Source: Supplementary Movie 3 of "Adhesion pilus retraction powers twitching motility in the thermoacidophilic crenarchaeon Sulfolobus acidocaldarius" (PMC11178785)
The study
The authors film live cells of the heat- and acid-loving archaeon S. acidocaldarius (grown at 75 °C) on glass, and use mutants and fluorescent labelling to ask what its type IV pili, thin filaments on the cell surface, do in surface behaviour.

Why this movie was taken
It is part of the live imaging of pili and of neighbouring cells. The strain is ∆upsE∆arlJ, which lacks UV-inducible pili and archaella, so adhesion (Aap) pili are the only type IV pili it can make. Alexa Fluor 568 NHS-ester labels exposed lysines of surface proteins non-specifically, so cell bodies are bright and pili may be seen as thin, fainter fibres. The display appears contrast-inverted: signal is dark on a light background. Single panel, instant structured illumination microscopy (iSIM) at high temperature, one frame every 0.5 s; the printed clock runs from 0 to 20 s. Scale bar 2 µm.

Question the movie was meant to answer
What do the cells and any visible pili do over time, and how do neighbouring cells behave relative to one another?

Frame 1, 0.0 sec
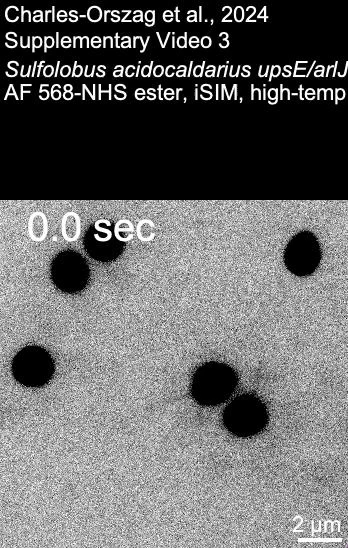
These are six *Sulfolobus acidocaldarius* cells, irregular cocci about 2 µm across, each wrapped in a membrane and a glycoprotein S-layer. The dye reacts with lysines on exposed surface proteins, so the heavily labelled envelope saturates the display, while a pilus, only nanometres thick, carries few dye molecules and barely rises above background. With UV-inducible pili and archaella removed, any type IV filament here should be an adhesion (Aap) pilus. A strain without those two filaments still makes stiff, unrelated adhesive "threads", however (PMC11178815), so not every fibre need be a pilus. Aap pilins are drawn from the membrane and stacked by an ATPase-driven machine. In bacteria, related pili extend, attach and retract, pulling cells along. Archaea lack a recognisable PilT-type retraction ATPase, yet Aap pili are linked to twitching (PMC11178815), so how they might pull is a key question. Linked movements of a fibre and its cell would be the telling evidence.

At the start, two cells stand alone and four form two close pairs, each pair separated by a narrow gap. The pairs could be recent daughters, cells drawn together by pili, or chance neighbours; one frame cannot decide. Faint smears and a weak streak beside the central pair may be fibres, but none can be traced confidently. Attachment and motility cannot yet be judged.

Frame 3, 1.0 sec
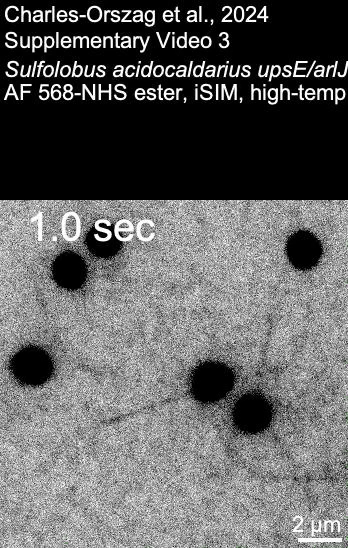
The cells now show what they were probably carrying all along: thin fibres, most likely Aap pili. One runs nearly straight for about 4 µm outward from the upper-left cell of the central pair, where the weak streak lay before. Others lie beyond its partner, in the space toward the upper-right cell, and beside the left cell, where one is short and curved and a fainter one points toward the upper-left pair. They emerge together within half a second, as background texture also sharpens, so a change in focus or display contrast is likelier than synchronous growth. Straightness suggests fibres held near the glass or under tension, but it is not diagnostic, because purified Aap are markedly flexible while the unrelated threads are mostly straight (PMC11178815). One fibre beyond the pair runs out of view and may belong to an unseen neighbour.

In the second half-second the pair's lower cell shifts about 0.35 µm away from its partner, widening their gap, so the two are not rigidly joined. A pulling pilus could do this, as could release of a tether or thermal jostling; no fibre visibly shortens in step. The upper-right cell becomes rounder in outline, perhaps by tilting.

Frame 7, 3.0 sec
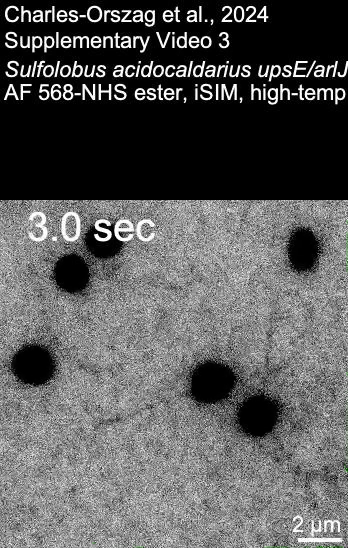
The cells now separate into held and mobile ones, as expected if tethers differ from cell to cell. The upper-left cell of the central pair stays put while its partner creeps about another 0.3 µm away over the first second or so, then nearly stops. Continuing in one direction fits a sustained pull, or drift until a tether goes taut, better than simple jostling. The moving cell heads toward the fibres beyond it, which become fainter and harder to trace, but fading could also be loss of focus, so retraction is not shown.

The solitary cell moves about 0.4 µm away from the pair by 2.0 s, then jumps most of the way back in the last half-second and appears elongated. Such a reversal suggests a flexibly tethered body rocking or turning, or a brief pull. A fibre extends toward it from near the pair, yet never visibly reaches it, so a link between them remains a guess. The long outward fibre persists beside its immobile cell, probably lying on the glass.

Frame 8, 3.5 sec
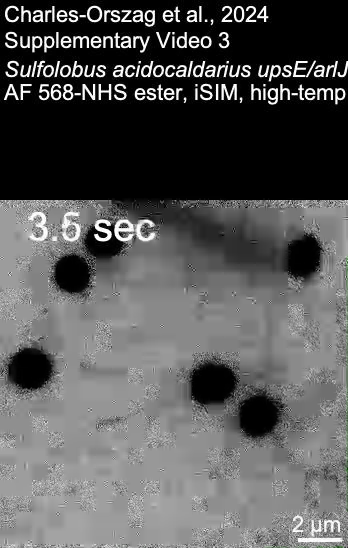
The two solitary cells shift while the paired cells hardly move, so attachment still differs from cell to cell. The upper-right solitary cell moves about another 0.3 µm toward the central pair and looks less elongated. A second step in the same direction fits a turning, tethered body or a short pull, but two steps are too few to set aside random jostling. The left solitary cell, quiet until now, slips about 0.2 µm away from the others.

A broad, diffuse shadow appears between the upper pair and the upper-right cell. It is probably an unattached cell passing above the focal plane, smeared by its motion. Without archaella it should be unable to swim, so convection in the heated medium would have to carry it. Such flow could also nudge loosely held cells, competing with pilus pulling.

Part of the long outward fibre and a trace of the one between the pair and the solitary cell remain, but compression erases faint detail, so missing fibre is not evidence of retraction.

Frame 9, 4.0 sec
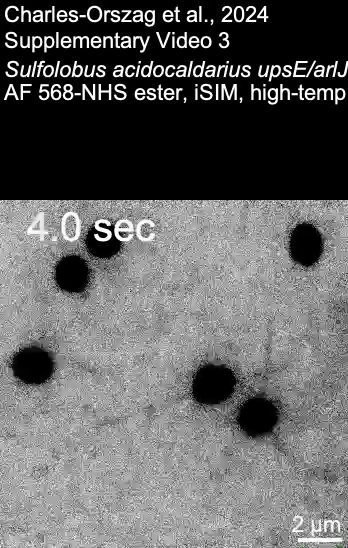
The two solitary cells swing back while both pairs hold, which suggests flexible tethers rather than travel. The upper-right cell moves about 0.6 µm away from the central pair, more than undoing its last step toward it, and the left cell regains most of its 0.2 µm slip. These reversals weaken the idea of a sustained pull toward the pair; a tethered body rocking in fluid, perhaps nudged by flow, fits better, though alternating pulls by different pili remain possible.

The diffuse shadow has gone within half a second, consistent with an unattached cell swept past above the focal plane.

Fibres can be traced again: the long outward one, the one pointing from near the central pair toward the upper-right cell, and a short one beyond the pair's lower cell. Their return near earlier positions argues that the intervening fading was mostly lost image detail, not retraction. The short curved fibre beside the left cell, possibly its own Aap pilus, also keeps its place through that cell's slip and return, but no fibre visibly shortens as a cell moves.

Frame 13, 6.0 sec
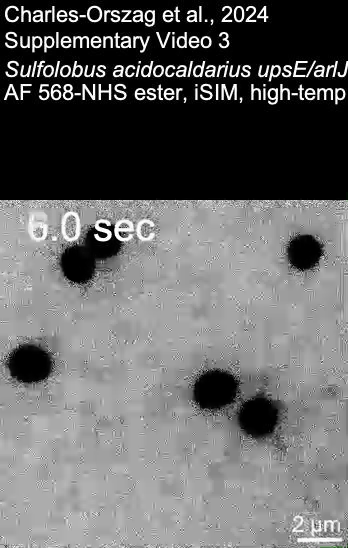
The upper-left pair closes up: its lower cell moves about 0.5 µm toward its partner, which barely shifts, and their narrow gap is lost. The lower cell starts after 4.5 s, takes about a second, and then stays put. Unlike the reversible rocking seen earlier, this is directed and held, as expected if an Aap pilus linked the cells and shortened, or if the cell swung on a tether and stuck to its neighbour. No fibre is visible between them, so the pull remains a guess.

The upper-right solitary cell dips about 0.8 µm toward the central pair by 5.0 s, most of it in the last half-second, swings about 0.5 µm back, and ends rounder, strengthening the case for a tilting, flexibly tethered body. In the central pair, the formerly immobile cell shifts about 0.25 µm, slightly narrowing the gap, so its anchor has some give.

A short fibre beyond the lower cell of the central pair persists. The long fibre is fainter but still traceable: its outer part stays in place while the part nearer the moving cell begins to swing with it, so the fibre is probably attached to that cell.

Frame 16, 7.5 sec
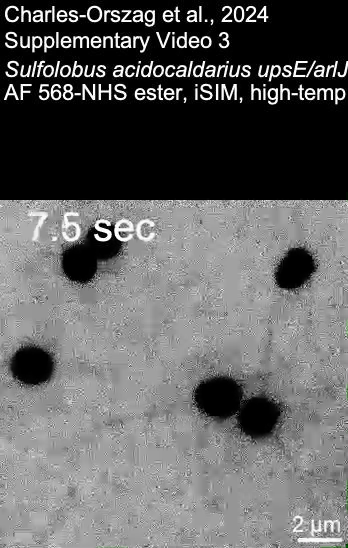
The formerly immobile cell of the central pair now closes on its partner. It creeps about 0.4 µm in one direction at a fairly steady rate through the interval, about 0.25 µm/s, continuing its earlier shift, and the gap nearly vanishes while the partner stays put. Slow, persistent motion fits an active pull better than jostling, with relaxation of a tether or surface adhesion as an alternative. It travels obliquely rather than straight at its neighbour, so any pull may come through a pilus fixed to the glass. That pilus is probably not its long outward fibre, which remains traceable with its outer part in place while the cell moves across and slightly away from it: the span between them is not shortening.

The upper-right cell swings about 0.7–0.8 µm toward the central pair, back, and toward it again, each within half a second. It ends elongated along that line, as a body pivoting on a flexible tether would. The fibre pointing at it now nearly reaches it, strengthening a possible link, but contact is unresolved. Alternating pulls or flow could drive this, and faster motion between frames would be missed.

The upper-left pair stays together, suggesting stable contact.

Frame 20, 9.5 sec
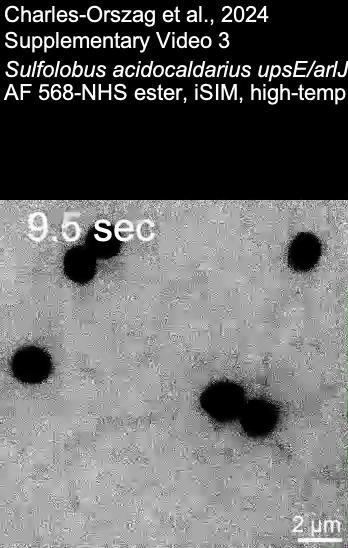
The central pair continues to close: the upper-left cell creeps about another 0.3 µm, now roughly toward its stationary partner, until their outlines merge. Its motion is steady and without reversal, at about half its earlier pace, as expected if contact or a tightening tether now resists it. A shortening Aap pilus between the cells or fixed to the glass remains a leading guess, but relaxation of a stretched attachment would look similar. The cell's long outward fibre is not the puller: its outer part keeps its place while its inner part swings over with the cell, which now lies about 0.5 µm farther from a dense spot on the fibre than at 1.0 s. Pilus growth at the base, or turning of the cell, could supply the extra length. Saturated labelling prevents us from seeing whether the two envelopes truly touch.

The upper-right cell behaves differently. It first becomes rounder without moving, then jumps 0.5 µm away from the pair, slips back 0.2 µm and jumps 0.5 µm away again, as a tilting, loosely held body would.

The fibre pointing toward it stays straight and nearly fixed through 9.0 s, rooted close to the stationary partner, so it is probably that cell's pilus, lying along the glass. That weakens the link suggested earlier. It fades in the last frame, with no visible shortening.

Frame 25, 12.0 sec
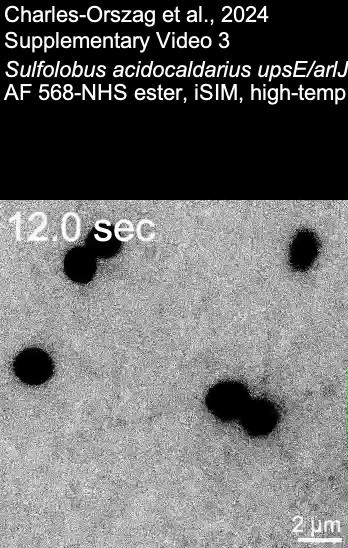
The central pair is still closing: its upper-left cell creeps another 0.2 µm or so toward its stationary partner, without reversing and more slowly than before. The cells' outlines now overlap further, so their bodies are probably pressing together, or one is riding slightly over the other, although saturated label exaggerates contact. Slowing against a neighbour fits a continuing pull meeting resistance, or a stretched attachment running out of tension. The short fibre beyond the partner comes and goes with image quality but keeps its place, so no visible Aap pilus shortens with the movement.

The upper-right cell lengthens, jumps about 0.5 µm away from the pair by 10.5 s while becoming rounder, and returns within the next half-second. It then shifts slightly sideways and back, ending narrower. Almost no net displacement again suggests a tilting body on a flexible tether.

The upper-left pair stays joined, consistent with stable contact.

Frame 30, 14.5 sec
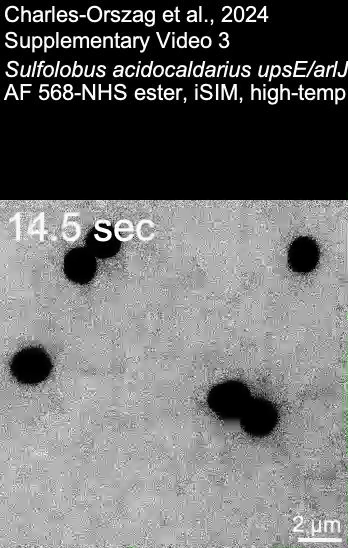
The central pair has nearly stalled: its upper-left cell advances no more than about 0.1 µm, close to what can be resolved, and neither cell springs back. Whatever closed the gap, a pilus pull or a relaxing attachment, is now probably balanced by contact with the neighbour or spent. Holding position without recoil also suggests that the two are stuck to each other or to the glass. The upper-left pair likewise stays joined.

The upper-right cell instead reverses at every frame, moving toward the central pair, away, toward, away and toward again by about 0.3–0.5 µm each time, while lengthening and then becoming rounder. This fits a tilting body held by a flexible tether, but because it reverses as fast as it is sampled, its true rhythm may be quicker.

A faint fibre leading toward it from near the pair's lower cell reappears at times in roughly the same place, without following these swings. That further weakens the idea that this Aap pilus drives them.

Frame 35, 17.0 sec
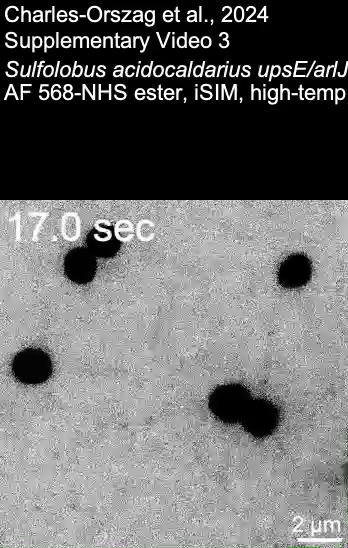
The upper-right cell breaks its frame-by-frame reversals and makes a more sustained excursion. It advances obliquely toward the central pair by about 0.4 µm and then 0.5 µm by 15.5 s, slows, and reaches about 1.2 µm from its start by 16.5 s before recoiling about 0.35 µm. Persistence followed by recoil fits a pilus pull that stretches another tether and then slackens, but flow against an elastic tether or chance steps on a slack one would look similar. At 16.0 s the cell is markedly elongated obliquely, roughly along its path, and it is rounder half a second later. That could be a body tilting or strained by attachments, or motion blur.

A dark body reaches the edge of view beyond the central pair at 17.0 s. It may be another unattached cell drifting past, so flow remains a live alternative.

No fibre can be traced shortening with these movements, so Aap-driven pulling remains a guess. A weak streak lies in the open space between the two pairs, but no cell is visibly linked to it.

Both pairs stay joined with no clear further approach, so the central pair's closure has effectively ended.

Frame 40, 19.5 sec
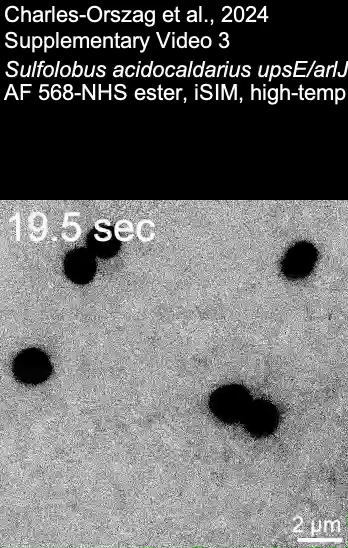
The upper-right cell remains loosely held, swinging back and forth along nearly the same oblique line while its neighbours stay put. It keeps recoiling from the central pair, by about 0.25 µm and then 0.1 µm, creeps back by roughly 0.5 µm over the next second, and springs away by about 0.65 µm in the last half-second. This slow approach and faster recoil would fit a pull loading an elastic tether until the pull lets go. The larger excursion before it did not follow that pattern, however: the cell then advanced at up to about 1 µm/s and recoiled more slowly. One such cycle, sampled every half-second, cannot rule out flow or thermal motion of a tethered body. Despite the recoils, the cell mostly stays nearer the central pair than it did before 15 s, so part of that earlier advance has been kept. Its changing elongation again suggests tilting.

Both pairs stay joined without recoil, so their contacts are stable. Faint strands appear briefly near the notch of the central pair at 19.0 s, but compression makes them unreliable. No fibre shortens with a movement: Aap pili remain plausible tethers or pullers, but the movie does not show retraction.

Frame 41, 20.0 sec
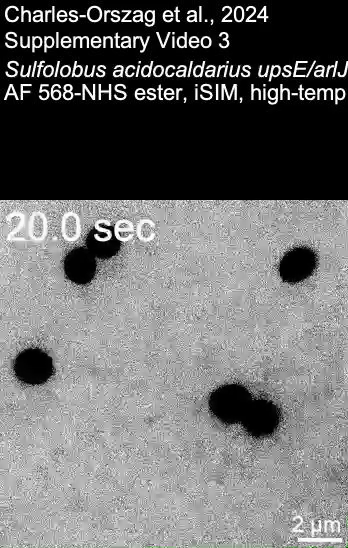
The upper-right cell turns back toward the central pair after its recoil, as expected of a body still held by a flexible tether. It moves about 0.2 µm, and its long axis rotates slightly, so part of the shift is probably pivoting or tilting. This half-second is too short to tell whether another slow approach is beginning, and flow or thermal motion would explain so small a step equally well.

Both pairs hold, and the left cell barely moves. Closure therefore outlasts whatever force produced it, probably because the cells now adhere to each other or to the glass. A faint haze lies at the notch of the central pair, but no fibre can be traced from it to the swinging cell.

Across 20 s, neighbouring cells came together and stayed together, while another kept rocking and, after 15 s, did so about a cell radius nearer the central pair. Aap pili are plausible links, but retraction was never seen, and the one long fibre that could be followed did not shorten as its cell moved. Showing that Aap pili are responsible would require comparison with cells lacking them.

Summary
These *Sulfolobus* cells sit on glass, where adhesion (Aap) pili, the only type IV pili this mutant can make, could tether them or pull them. Thin fibres, probably Aap pili, appear by 0.5–1.0 s, one about 4 µm long beside the central pair. Unrelated adhesive threads, also made by a strain lacking UV-inducible pili and archaella (PMC11178815), are an alternative identity. The fibres fade and return in nearly the same places, so their disappearances do not show retraction.

The central pair first separates, from about 2.0 to 2.5 µm between centres by 2 s. From about 5 s its upper-left cell creeps toward its partner, slows, and nearly stalls by 14.5 s, about 1.45 µm centre to centre. The upper-left pair closes faster, between 4.5 and 6.0 s. Both pairs then stay together to 20.0 s, suggesting adhesion to each other or to the glass. The upper-right cell rocks throughout, probably on a flexible tether; after 15 s its rocking centres about 0.8–0.9 µm nearer the central pair. The left cell shifts only slightly.

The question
The movie answers the question partly. It shows neighbours behaving differently: two pairs close and stay closed (4.5–6.0 s; about 5–14.5 s), one solitary cell swings and finally relocates (15–16.5 s), and another mostly stays put. It shows probable pili as faint, mostly straight fibres. The fibre pointing toward the upper-right cell keeps its place without following that cell's swings. The long fibre of the closing cell swings with it while its outer part stays fixed, so it is probably attached at both places. The movie does not show what pulls: no fibre visibly shortens with a moving cell, and none is resolved between closing cells. The published caption attributes such contacts to Aap retraction, which is plausible. In another film of this strain, a cell travels about 10 µm in 32 s, roughly 0.3 µm/s, similar to the fastest phase of the central pair's closure. Tether relaxation, flow and thermal motion remain alternatives here, and compression hides faint fibres.

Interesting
1. The long fibre does not shorten as its cell closes on the partner. A dense spot on it stays put along the fibre while the cell centre moves from about 3.0 to 3.8 µm away, so this fibre probably trails the movement. The lengthening is fairly certain; its cause could be growth at the base, a turning cell, or sliding over the fibre. Labelling pili in a second colour after a delay would reveal new growth.

2. The central pair closes at a falling speed, from roughly 0.25 µm/s to nearly zero, without recoil, ending closer than the apparent cell width. This could be a pull meeting resistance, without a PilT-type retraction ATPase, or a stretched attachment relaxing as one cell presses on or over the other. The slowing is fairly certain, its cause is not; saturated label exaggerates overlap. Tracking many pairs with and without Aap pili, and measuring force with optical traps, would test this.

3. Until 14.5 s the upper-right cell's successive steps tend to reverse, as for random positions about one anchor sampled slowly. Then it advances about 1.2 µm and stays mostly nearer the pair, where it had also lingered at 6.5–8.0 s. It could be switching between tethers, or pulled to a new one. My confidence is low at half-second sampling. Faster imaging under controlled flow, with pilus-less and fixed cells as controls, would separate pulling from passive motion.

